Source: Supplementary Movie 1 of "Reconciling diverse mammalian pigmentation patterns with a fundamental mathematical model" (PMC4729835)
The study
The authors combine live imaging of mouse embryos and embryonic skin with a stochastic computer model to ask how melanoblasts, the embryonic precursors of pigment cells, colonise the developing skin, and how coat patterns and unpigmented belly spots arise.

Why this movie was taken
It is one of two movies (1 and 2) showing melanoblasts in the dermis, on the dorsolateral pathway, at E11.5. A whole living embryo was embedded in agarose with the dorsal part of the flank pressed against a gas-permeable membrane and imaged on an inverted confocal microscope (20x objective, 37 °C). Melanoblasts are labelled with EYFP (shown yellow) using Pmel-CreERT2 with R26R-EYFP, induced by 4-hydroxytamoxifen given to the mother at E10.5. The grey background is probably transmitted light (not stated). Single panel; the arrow runs from dorsal (D) to ventral (V). Frames are 5 min apart; the printed clock runs from 0 to 1035 min. Scale bar 100 µm.

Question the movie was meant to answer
How do melanoblasts behave in the E11.5 dermis, and how does any movement relate to the dorsoventral axis?

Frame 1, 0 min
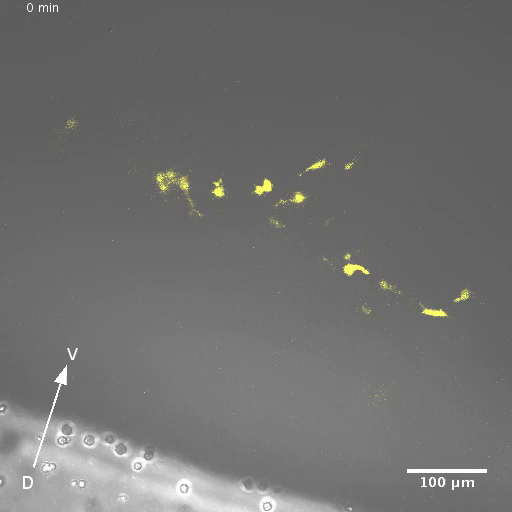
Melanoblasts, the neural crest-derived precursors of pigment cells, are spread through the dorsal flank of a living E11.5 embryo. In mouse, they leave the crest near the dorsal neural tube and enter the dorsolateral pathway between the somites and surface ectoderm. There, Kit signalling supports their survival and migration, before most cross into the epidermis over the following days. Their ventral spread could come from directed migration, or from random movement combined with proliferation and tissue growth; tracking cells against the dorsoventral axis can help separate these.

EYFP marks cells in which Pmel-driven CreERT2 recombined the reporter, and their descendants, so unlabelled melanoblasts may lie among them.

At the start, about fifteen labelled cells form a loose band roughly parallel to the presumed dorsal margin, mostly some 250–350 µm ventral to it, with one faint cell closer. They are already dispersed, though a few lie close together. Some are compact, while others are elongated or extend thin processes, as expected of motile mesenchymal cells. These shapes share no obvious dorsoventral alignment: one bright cell lies nearly along the anteroposterior axis, and another extends a process dorsally. Faint cells are probably deeper or out of focus. Whether any cell is moving cannot yet be judged.

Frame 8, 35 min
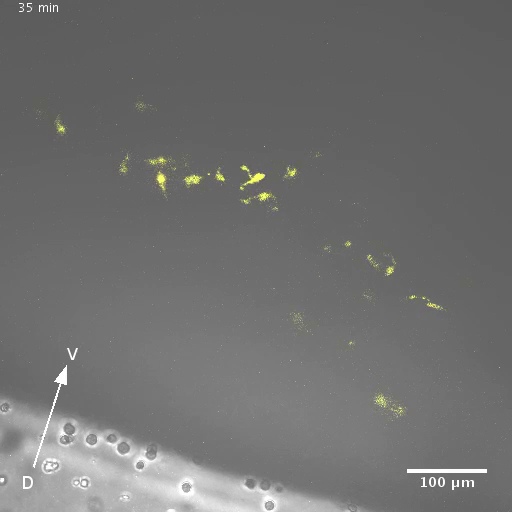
The melanoblasts are actively crawling, each repeatedly choosing its own direction. One cell that began compact with a thin process stretches into a spindle along the anteroposterior axis by 20 min. By 35 min its body has probably shifted about 40 µm that way, over 1 µm/min. The bright cell dorsal to it shortens, then moves the opposite way along this axis and somewhat ventrally, so shared tissue drift cannot explain both. Further along the band, a cell replaces its dorsal process with a sideways one between 25 and 35 min and shifts slightly toward it, while a neighbour grows a branch but barely advances.

Probably, actin-driven protrusions compete and the body follows the one that adheres best. No shared ventral bias shows yet.

Faint cells appearing dorsally, and bright ones dimming, probably reflect movement through the focal plane. The two patches nearest the dorsal margin could be a division or a second cell arriving.

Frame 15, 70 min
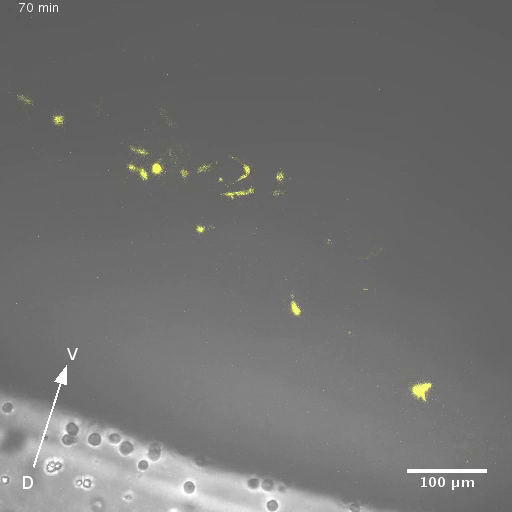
Melanoblasts are switching between crawling, reshaping and, probably, proliferating. In the middle of the band, one cell rounds up by 45–50 min; by 60 min two dimmer bodies lie in its place, and by 70 min they sit about 25 µm apart along the anteroposterior axis. This is probably a division, with daughters soon crawling apart, though branching or a neighbour entering focus could look similar. An adjacent bright cell also draws in its dorsal process and rounds, perhaps for mitosis.

Migration remains individual. The dorsalmost cell travels about 40 µm obliquely, ventrally and along the body axis, rounding at 65 min before extending new protrusions, while a spindle in the band shifts roughly 25 µm the opposite way along that axis. Another cell curls into a crescent with little net progress.

The dorsalmost pair of patches resolves into one body, so it was more likely one stretched cell than a division. Dorsal cells brighten as others fade, suggesting a focal shift.

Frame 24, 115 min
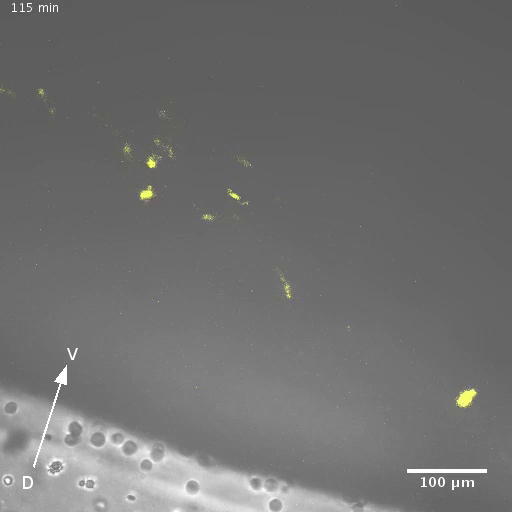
Neighbouring melanoblasts are crawling in opposing directions along the dorsoventral axis, which argues against a strong common ventral pull. In the crowded part of the band, a cell turns and moves about 25 µm dorsally, stretching and then shortening as it goes. It does so although the tissue itself drifts about 6 µm ventrally. Meanwhile, a cell between the band and the dorsalmost one shifts about 20 µm ventrally behind a thin ventral process, roughly 15 µm of it beyond that drift. The dorsalmost cell covers about 55–60 µm almost entirely along the body axis (about 1.3 µm/min). It elongates by 80–90 min, shortens by 100 min, then reorients, consistent with adhesion at the front followed by actomyosin contraction at the rear. The band's spindle reorients with little net travel.

The adjacent rounded cell stays compact without a clear split, so mitosis remains unconfirmed. The presumed daughters dim and cannot be followed, leaving that division uncertain too. Widespread fading probably reflects cells leaving focus, so the lower visible count does not show cell loss.

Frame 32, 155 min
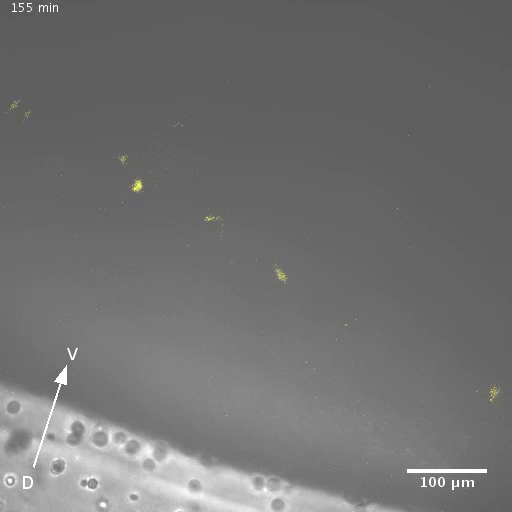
The melanoblasts keep crawling individually, with pauses and changes of direction but no common ventral course. The dorsalmost cell advances about 30 µm by 140 min, mainly along the body axis with some ventral progress. It then broadens and branches, with one process pointing dorsally, and slows sharply as it narrows along the dorsoventral axis. Competing protrusions probably interrupt its polarity before it chooses a new front.

The spindle between this cell and the band shows the other half of the crawling cycle: its ventral tip nearly holds position while its dorsal end draws in about 20 µm, shortening it. In the band, the cell that had moved dorsally shifts about 15 µm along the body axis, opposite to the dorsalmost cell, but hardly changes its dorsoventral level once slow ventral tissue drift is allowed for. A faint cell at the band's far end probably moves obliquely dorsally.

The rounded neighbour extends a sideways process by 130 min without visibly splitting, which weakens the mitosis reading. Near-simultaneous dimming most likely reflects a focal shift.

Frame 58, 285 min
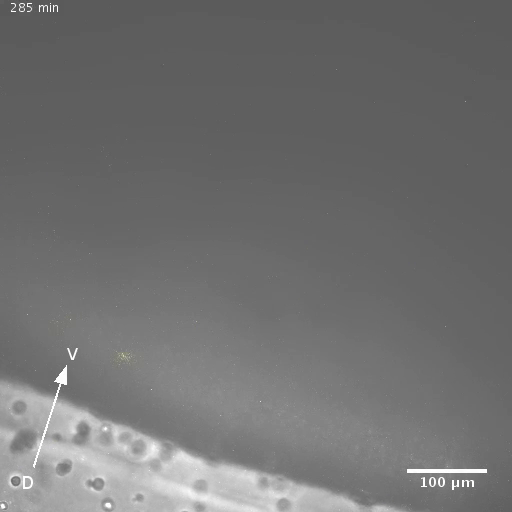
One melanoblast makes the clearest dorsal run so far, so these cells can travel against the ventral direction in which the population must spread. Between 175 and 220 min, the band cell stretched along the body axis moves about 40 µm almost directly dorsally (about 1 µm/min), elongating obliquely by 200 min. It then nearly stops, showing two close patches at 240 min that could be one stretched cell. Its compact neighbour hardly moves before fading, and the short spindle shifts only about 10 µm, so tissue drift cannot explain the run. The pair at the band's far end also shifts somewhat dorsally.

Nearly all the band cells fade by 285 min, many in place and without visible fragmentation. A diffuse cell about 75 µm from the dorsal margin holds its place from about 230 min and brightens. Between 180 and 230 min, very faint patches lie successively closer to the margin and could be this cell running dorsally, but they are too weak to link. The embryo's margin has drifted about 25 µm ventrally since the start, so the tissue is also shifting under the microscope. A focal shift across the curved flank probably explains the fading better than cell death, bleaching alone or mass dorsal migration.

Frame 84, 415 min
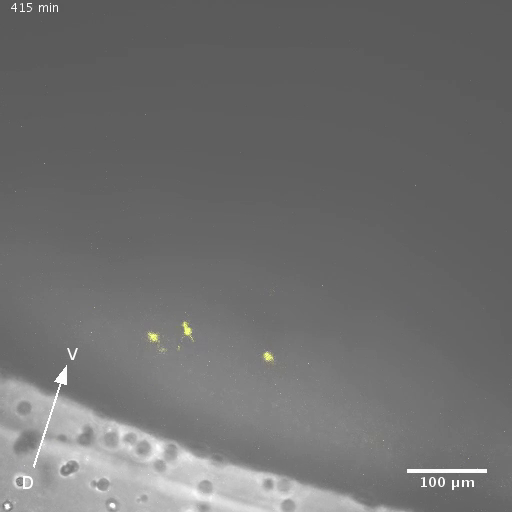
Melanoblasts here are alive and crawling in opposite directions along the dorsoventral axis, again without a shared ventral course. Three bright cells resolve by 370 min, which supports focus loss rather than widespread death as the cause of the earlier fading. Two of them cannot be matched to cells tracked before.

The diffuse cell near the dorsal margin sharpens and moves about 35 µm ventrally between 330 and 370 min (roughly 0.9 µm/min, less certain while blurred). It then turns, sends a process along the body axis and slows sharply, rounding by 415 min. Its neighbour extends a thin process dorsally before its body shifts about 30 µm that way, consistent with protrusion and adhesion leading body translocation. The third cell travels about 50 µm, mostly dorsally, from 350 to 415 min, alternating compact and stretched shapes.

The first two bodies end about 45 µm apart, with no visible contact, so contact repulsion cannot be tested here.

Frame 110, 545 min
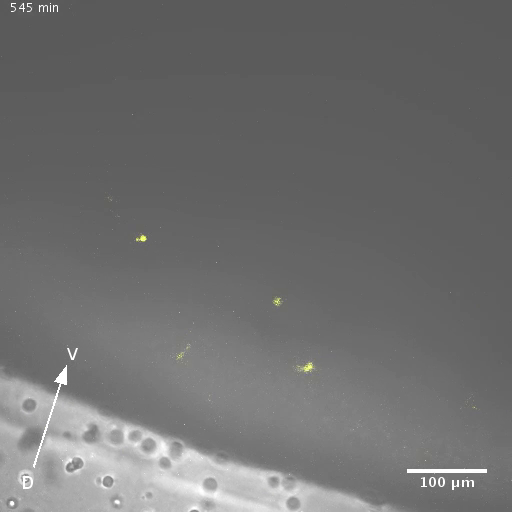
One melanoblast reverses along the dorsoventral axis, which fits short-lived polarity better than steady attraction in either direction. The cell that had been travelling dorsally goes about 35 µm further, mostly dorsally, by 435 min (about 1.8 µm/min). It then elongates and turns along the body axis, and between 460 and 500 min climbs roughly 45 µm ventrally. It ends near its starting dorsoventral level but about 50 µm along the body axis, then stretches and reorients with little travel. Tissue drift is under 10 µm.

The other bright pair move closer, to about 25 µm apart at 435 min. One then blurs as it goes dorsally, and by 480 min the two cannot be separated; a single faint cell remains. Contact is possible, but focus loss hides whatever follows.

Two more ventral cells brighten almost in place and stay compact, about 190 and 215 µm from the dorsal margin, just dorsal to where the first band lay. They cannot be matched to earlier cells, but brightening without travel fits cells coming into focus. Their stillness beside a running cell shows that motility differs between labelled cells.

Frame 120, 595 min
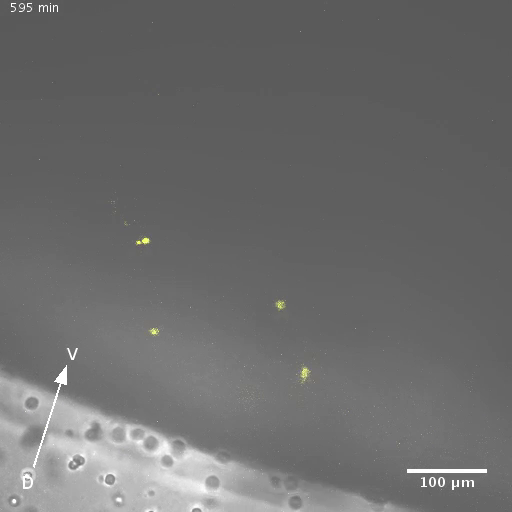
The melanoblasts show that a ventral protrusion does not always lead to ventral travel. The faint cell left after the earlier pair merged covers about 45 µm (roughly 0.9 µm/min), mostly along the body axis. Around 570 min it breaks into two faint patches, probably one stretched cell. It turns, lines up dorsoventrally by 580 min, and rounds up at its ventral end by 595 min, for about 20 µm of net ventral progress. This fits a front that holds while the rear draws in.

The cell that had reversed direction instead swings from the body axis toward the dorsoventral axis and by 580 min extends a ventral process about 20 µm long. By 595 min the process has gone and the body has barely moved, so that protrusion probably failed to hold or generate traction.

Nearer the dorsal margin, a diffuse signal appears around 550–575 min and by 595 min lies about 40 µm farther along the body axis; it may be one out-of-focus cell sliding that way.

The two compact ventral cells shift only about 5 µm, together, as expected of tissue drift. A small patch beside one separates more clearly; it could be a process or a shed fragment.

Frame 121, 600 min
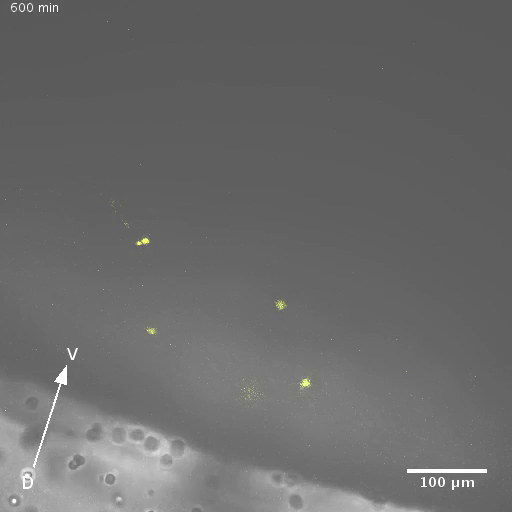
One melanoblast now draws in its ventral end and shifts dorsally, completing the failed ventral excursion. This is probably the cell whose ventral process disappeared before 595 min. It goes from stretched along the dorsoventral axis to compact, and its centre moves about 11 µm dorsally in 5 min. Its ventral end retracts by roughly 15 µm while its dorsal end advances only about 5 µm, so the high apparent speed mostly reflects retraction. Actomyosin contraction with release of ventral adhesions probably drives this, with the dorsal side holding.

Tissue drift is unlikely to explain the move. A shadow dims the transmitted light along the embryo's dorsal outline, but the outline itself stays put. The two compact ventral cells hold position, the other small cell shifts only 3–4 µm along the body axis, and a diffuse cell nearby does not follow dorsally. That diffuse cell brightens almost in place during these 5 min, probably coming closer to focus, and may be the faint cell that lay about 40 µm along the body axis before 580 min.

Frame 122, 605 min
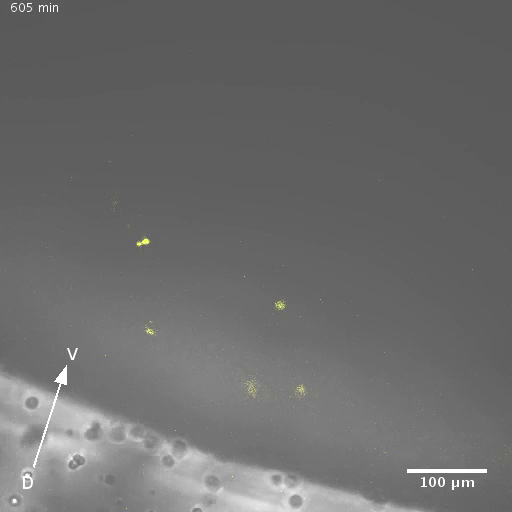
The melanoblast that drew in its ventral end keeps going dorsally, so that retraction began real travel rather than only a change of shape. Its centre moves another 10 µm or so, almost directly dorsally, making about 20 µm in 10 min (roughly 2 µm/min, faster than most earlier runs). Its ventral adhesions have probably released while the dorsal side now pulls the body along. It also dims and looks grainier, so it is probably moving out of focus too, which makes its exact position less certain.

Its diffuse neighbour brightens and shifts about 5 µm the other way, ventrally, though blur makes this uncertain. The two compact ventral cells hold position, the small dorsal cell barely shifts, and the embryo's dorsal outline stays in place behind a passing shadow. Whole-tissue drift therefore does not explain the run. Again, neighbouring cells under similar conditions behave differently along the dorsoventral axis, with no shared ventral course.

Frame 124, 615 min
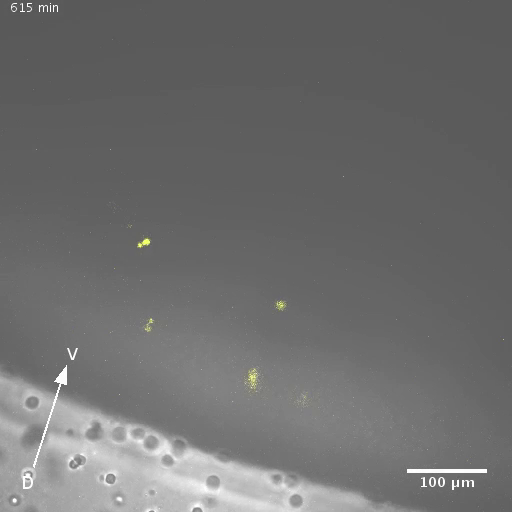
Three neighbouring melanoblasts are moving or reshaping independently along the dorsoventral axis, again without a shared ventral course. The diffuse cell continues ventrally by about 12 µm (roughly 1.2 µm/min), brightening and stretching along that axis, so the small ventral shift suspected earlier was probably real travel. The dorsally running cell moves about another 10 µm dorsally while slipping along the body axis. It has slowed and dims to a faint haze. The two lie at similar distances from the presumed dorsal margin, so their opposite brightness changes probably reflect cells changing depth rather than one common focal shift.

The small dorsal cell switches from compact to stretched. A ventral spot brightens and holds position as the main body shrinks and edges a few micrometres toward it, consistent with an anchored front drawing the cell ventrally. Its two patches are probably one cell; division is not shown. The compact ventral cells stay in place, so tissue drift cannot explain these movements.

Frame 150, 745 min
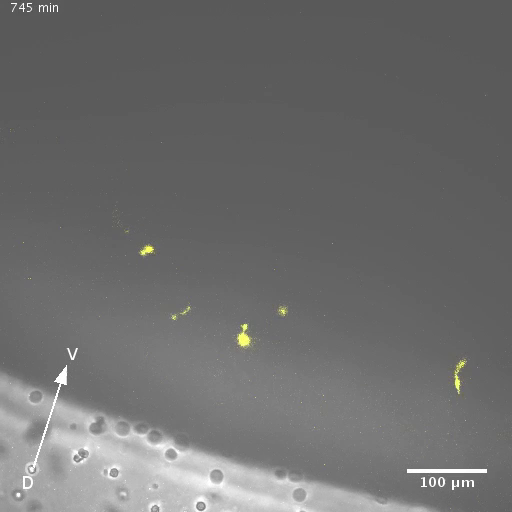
Two melanoblasts make real ventral progress, but in separate bouts broken by pauses and turns. The diffuse cell comes into focus and travels about 37 µm ventrally by 660 min (roughly 0.8 µm/min). It then stalls for an hour, stretched along the body axis. By 725 min it has a thin, bent ventral process and a fine trailing one. The ventral tip then holds while the body moves about 20 µm to the bend, and the trailing process disappears. Adhesion at that tip probably succeeded where the earlier ventral protrusion failed.

The small dorsal cell's two patches merge by 635 min, supporting one cell rather than division. It sits still, extends a process from 700 min, then shifts nearly 30 µm obliquely ventrally after 725 min.

The former dorsal runner slides about 25 µm along the body axis, then is lost from view. Near the edge of the field, another melanoblast sharpens from a faint blur between 720 and 740 min, so it probably comes up from another depth, and stretches dorsoventrally. The compact cells shift 6–8 µm dorsally, so drift cannot explain the ventral moves.

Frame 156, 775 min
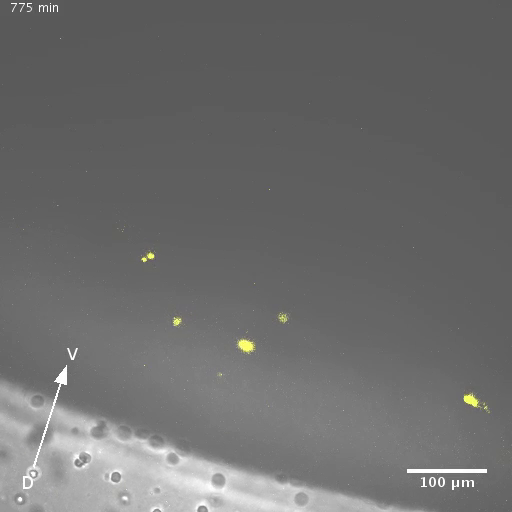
The melanoblasts withdraw ventral protrusions without gaining ventral ground, so their earlier ventral progress does not become a sustained course. The cell stretched dorsoventrally near the edge of the field, apart from the others, draws in its ventral end by 755 min. By 760 min it forks dorsally, then commits to a process along the body axis. Its centre ends about 35 µm away, roughly 30 µm beyond shared drift, partly dorsal and partly along that axis. Probably, actomyosin contraction clears the old front while a new adhesive protrusion sets the next direction.

The brightest cell loses its short ventral process by 750 min, rounds, then lengthens slightly along the body axis. The thin cell beside it collapses by 755 min into a compact body near its former dorsal end. Neither gains ventral ground. The compact cells and embryo margin shift dorsally by about 6–8 µm, so much of the apparent dorsal movement of these two cells is tissue drift.

A faint spot appearing dorsally is probably a cell nearing focus, but could be debris.

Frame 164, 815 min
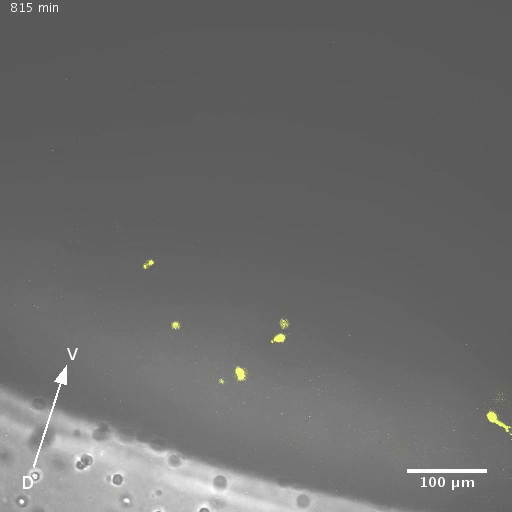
One melanoblast divides, the clearest sign yet that proliferation adds to the population while cells wander. The rounding noted in the brightest cell was probably mitotic. It stretches obliquely, mostly along the body axis, narrows to a dumbbell by 790 min, and by 795 min has become two similarly bright bodies. The progressive waist favours cytokinesis over two overlapping cells separating.

The presumed daughters quickly resume crawling, going from about 35 to 65 µm apart in 20 min. One travels ventrally and along the body axis, the other mainly dorsally. After allowing for 5–9 µm of dorsal tissue drift, their dorsoventral moves are roughly equal and opposite, so common ancestry and surroundings impose no shared course. Division plus dispersal of this kind could spread cells without ventral guidance.

The isolated cell extends a long process along the body axis by 800 min. Its body then jumps about 25 µm after it within 10 min, consistent with a front that anchors before rear contraction. It gains little dorsoventral ground beyond drift.

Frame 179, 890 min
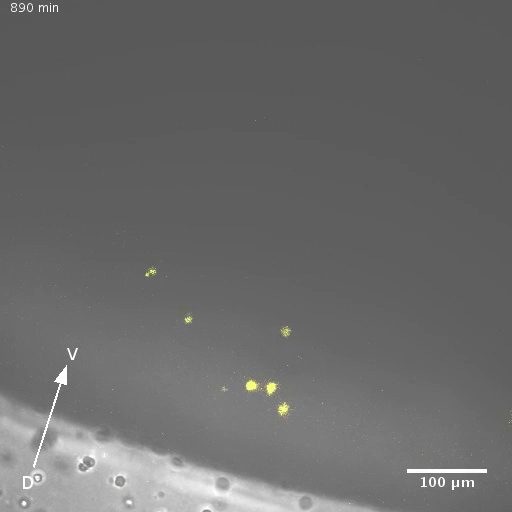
The presumed daughters come back together, so their initial separation was not sustained dispersal. The ventral daughter first runs up to one of the still, compact cells, coming within about 3–6 µm of it at 815–825 min. It then extends a dorsal process and reverses, travelling about 55 µm almost directly dorsally beyond roughly 10 µm of shared drift, while the compact cell does not respond. Contact inhibition, in which touching cells turn away, operates in migrating neural crest of frogs and zebrafish (PMC5536867) and could cause this. The two cells may lie at different depths, however, and spontaneous turning is common here.

Its sister shifts only about 12 µm, mainly along the body axis. A thin process spans the gap between the sisters by 850 min and thickens by 880 min, suggesting contact, but by 890 min it has withdrawn and the bodies are only about 25 µm apart. That contact has therefore not yet produced visible repulsion.

Another compact cell stretches along the body axis, then grows a ventral process by 880 min and follows it, gaining about 20 µm ventrally beyond drift. Opposite travel again argues against shared ventral guidance.

A dorsal cell sharpens with little travel, probably entering focus. The isolated cell leaves the field.

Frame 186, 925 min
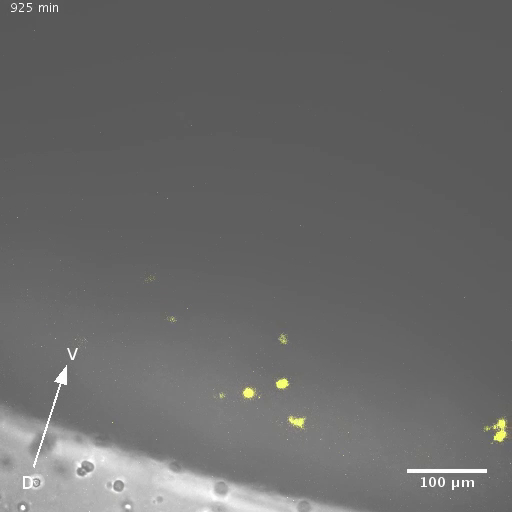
One presumed daughter now moves away from its sister, so their approach did not become lasting contact. It stretches obliquely to about 30 µm by 910 min, with its leading end pointing ventrally and away from the sister, then draws in its rear and shortens by 925 min. After allowing for about 9 µm of shared dorsal drift, it gains nearly 20 µm ventrally and 10 µm along the body axis, widening the gap from about 25 to 45 µm. Delayed contact repulsion could cause this, but the sister stays compact and merely drifts, so spontaneous repolarisation fits as well.

The dorsal neighbour dims at 910 min, then reappears elongated and moves roughly 20 µm along the body axis, probably changing depth on the way. A fainter, more ventral melanoblast travels a similar distance the opposite way, following a process extended by 900 min, but gains little ventral ground.

Another bright melanoblast enters from outside the field. Its two lobes could be one branched cell or a pair, and it may be the isolated cell returning.

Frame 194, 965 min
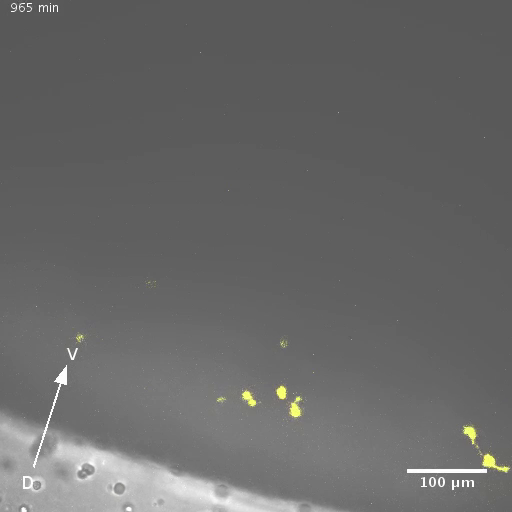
Melanoblasts come together and move apart while pursuing separate courses. The two-lobed melanoblast that entered now looks like two cells: a bright tangle until 945 min, it resolves by 965 min into bodies about 43 µm apart, joined by a thin thread. Their irregular, branched shapes lack the rounding seen before the earlier division, so touching cells separating is likelier than fresh cytokinesis. The thread is probably a retraction fibre or shared process. Both gain dorsal ground beyond about 6 µm of drift, and the more dorsal one extends a process along the body axis, away from its partner.

The presumed daughter's dorsal neighbour grows a fine dorsal process by 940 min, withdraws it, then moves oppositely, ending nearly 20 µm ventrally beyond drift. Meanwhile the daughter extends dorsally toward it. They nearly touch at 960 min; by 965 min the daughter has withdrawn its process, as contact inhibition might produce, but the bodies remain only about 27 µm apart. Its sister becomes bilobed, perhaps from a new process.

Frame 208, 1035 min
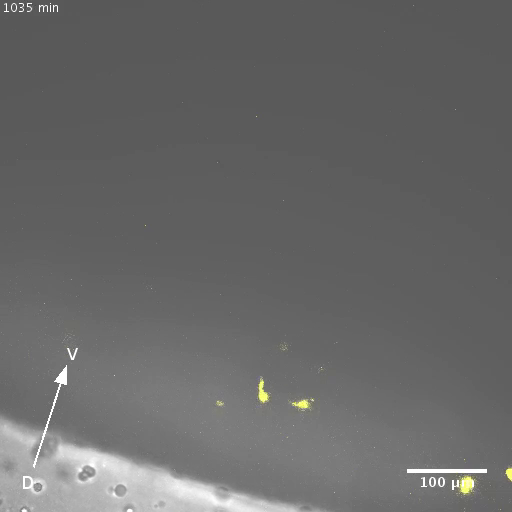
The movie ends with two melanoblasts making similarly long runs in opposite dorsoventral directions, again arguing against a strong shared ventral pull. The dorsal neighbour of the presumed daughter travels about 60 µm ventrally beyond roughly 5 µm of drift (0.9 µm/min), dimming late as it probably changes depth. Near the edge of the field, one of the thread-linked cells goes almost as far dorsally, pausing around 1000–1010 min. The thread is lost by 975 min and its partner leaves along the body axis.

The daughter and its neighbour appear to touch at 1000 min and part by 1010 min. The neighbour's body moves to where its ventral process already lay, while the daughter keeps its course along the body axis, so contact reversed neither cell; this weakens the earlier contact-inhibition reading.

The sister slides along the body axis, then extends a ventral process and gains ground. Short-lived polarity, rather than ventral guidance, best fits these few cells, though a weak bias would need statistics over many tracks.

